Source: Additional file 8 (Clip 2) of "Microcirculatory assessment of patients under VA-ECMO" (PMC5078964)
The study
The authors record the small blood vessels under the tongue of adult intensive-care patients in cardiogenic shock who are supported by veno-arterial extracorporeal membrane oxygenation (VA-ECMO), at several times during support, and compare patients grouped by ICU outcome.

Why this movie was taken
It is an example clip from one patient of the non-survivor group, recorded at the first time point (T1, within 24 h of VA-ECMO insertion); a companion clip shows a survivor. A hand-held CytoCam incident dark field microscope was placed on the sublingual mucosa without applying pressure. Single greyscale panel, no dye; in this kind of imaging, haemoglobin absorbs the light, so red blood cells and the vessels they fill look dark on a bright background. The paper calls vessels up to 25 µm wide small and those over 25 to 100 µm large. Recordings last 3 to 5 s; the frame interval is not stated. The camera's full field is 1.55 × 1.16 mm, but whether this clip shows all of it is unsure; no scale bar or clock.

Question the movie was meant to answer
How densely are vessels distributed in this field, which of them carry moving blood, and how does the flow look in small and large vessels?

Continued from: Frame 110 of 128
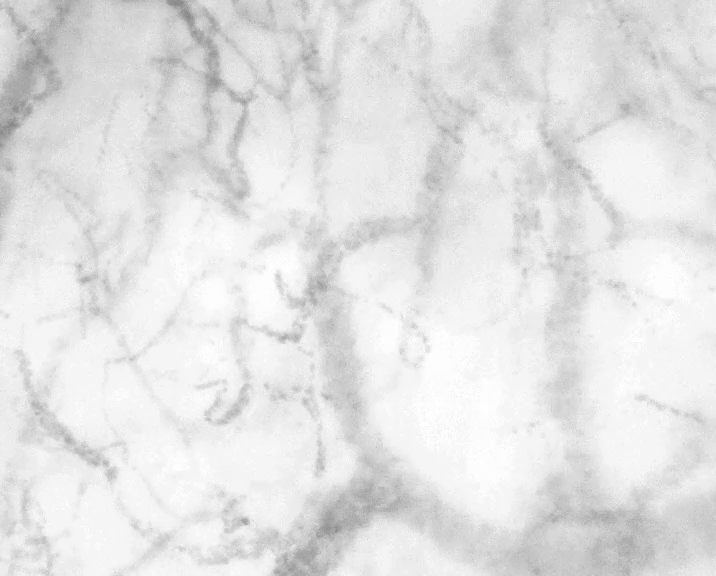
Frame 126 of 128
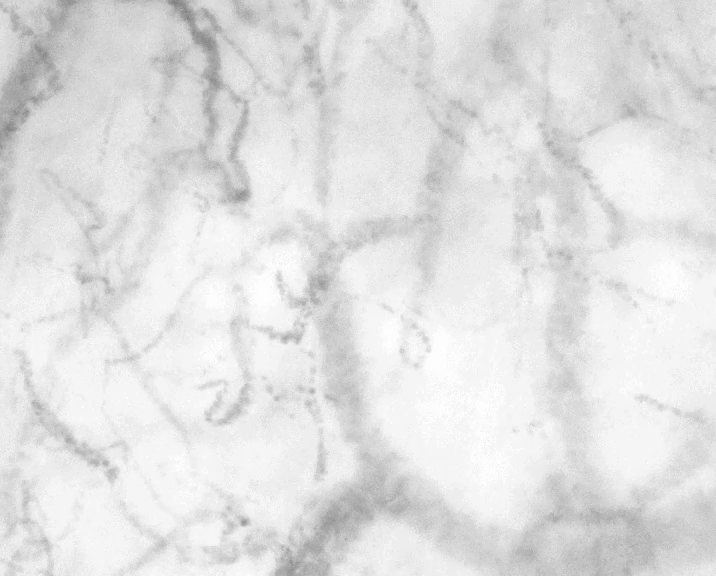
The upper network is now its most densely filled. The vertical vessel above the crown carries a thick, dark column of red cells, far denser than at the start, and the short branch it supplies through the cross-segment is continuously packed. The branch's column turns sharply at the fork's right shoulder and rises into the crown, with a pale gap between its two limbs. What I called a shoulder is therefore a hairpin turn. Because the crown also receives the vertical vessel and passes blood on to the left limb, it is probably a small collecting venule. Dense cells at the bend do not mean arrest, since cells continue beyond it.

The thin arched capillary regains its column toward the broader loop. The narrow far-left hairpin also refills near its tip, while the strand beyond thins again, consistent with intermittent supply.

The lower hairpin, tiny loop and lower far-left oblique vessel keep the same beads in the same places, so they are probably arrested. The right-hand capillary only creeps.

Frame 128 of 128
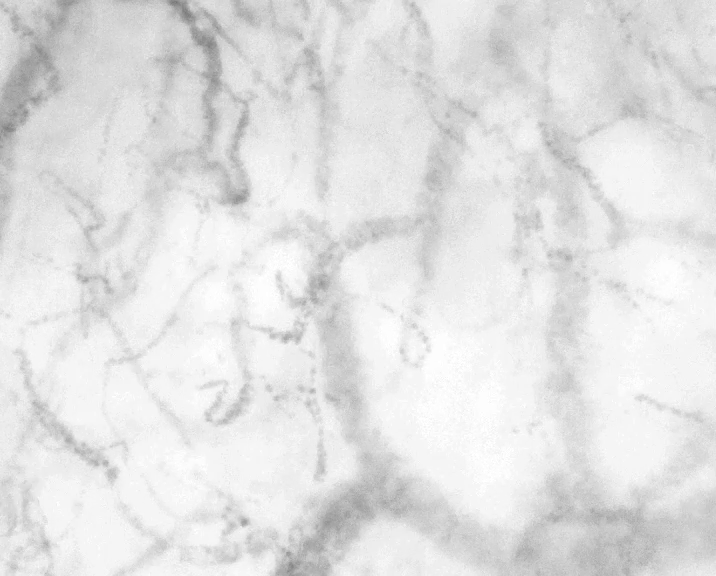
The refilled upper branch keeps its red-cell supply to the end of the clip. Both limbs of its sharp turn and the dense bend between them stay filled over these last two frames, about 0.05–0.08 s if the clip lasts 3–5 s. The cells form a smooth, packed column, so continued flow would move them without changing the vessel's outline. A beaded string above the middle broad vessel becomes more evident, while the curl beside the bend fades; these faint changes could be either cell movement or visibility.

Over the whole clip, perfusion differs sharply between neighbours. The upper branch, arched capillary and far-left thin capillaries gained moving red cells, while the lower hairpin, tiny loop and lower far-left oblique vessel held the same beads throughout, as arrested blood would. The broad vessels flow slowly: the right-hand one moves toward the lower junction, but the upper part of the central one is nearly still. Oxygen delivery is therefore probably uneven despite well-filled large vessels, but one patient's clip cannot link that pattern to outcome.

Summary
Sublingual capillaries carry red cells past the tissue, which takes up their oxygen, and venules drain the blood. Here haemoglobin reveals only vessels holding red cells. At frame 1, pale broad vessels, probably venules, were filled, while small vessels looked sparse and beaded. If the clip lasts 3–5 s, the first 1.3–2.2 s (to frame 57) saw the thin arched capillary and the fork's right limb drain of red cells, while cells entered a short upper branch and a front ran outward along a far-left capillary. Supply to the upper network kept rising: its vertical vessel and short branch grew steadily denser. Between about 2.0 and 4.2 s (frames 87–108), a packed train closed a plasma gap in the branch, rounded a sharp bend and entered the crown, a probable small collecting venule. The arched capillary then refilled. The lower hairpin, tiny loop and lower far-left oblique vessel held the same beads from first to last frame.

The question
The movie answers much of this. Small vessels are unevenly distributed: denser in the upper network, with wide unfilled areas beside the central and right-hand broad vessels (frames 1, 77, 128). Density cannot be stated precisely because brightness alters visibility and calibration is uncertain. On the assumed scale and timing, moving blood is clear in the upper branch (very roughly 100–350 µm/s, intermittent supply), and faster trains pass through several thin capillaries. The lower hairpin, tiny loop and lower far-left vessel are probably arrested, and the right-hand capillary creeps. Large vessels are slow: the right-hand one moves toward the lower junction at about 30–190 µm/s, the lower central one drifts the other way and pauses, and its upper continuation is nearly still. In the companion survivor clip, the columns I followed are more continuous and show no such fixed beads, but two clips cannot support a comparison of outcomes.

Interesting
1. A packed red-cell train follows a plasma-rich spell in the upper branch (frames 87–108), after its feeding vessel has become denser. Changing partitioning upstream could cause this, as could arteriolar tone or a white cell briefly blocking entry. I am fairly sure of the movement, unsure of the cause. Longer recordings of the feeding junction, plus labelled white cells in an animal model, would test it.

2. Arrested vessels lie beside flowing ones, and even part of a broad vessel is nearly still. Low driving pressure, red-cell aggregation or microthrombi could do this. So could light probe pressure, since locally sluggish or changing flow in large vessels is scored as a sign of it (PMC4722634). Confidence in the arrest is fairly high, in its cause low. Repeat recordings at the same spot with the probe lifted slightly would help.

3. Speeds in the upper branch, its feeding vessel and the right-hand broad vessel rise and fall together, faster near frames 25–37 and 91–115 and slower between. Ventilation, residual heartbeats or probe movement could drive this. Confidence is low to moderate, with fewer than two cycles seen. Recording with arterial and airway pressure would separate them.

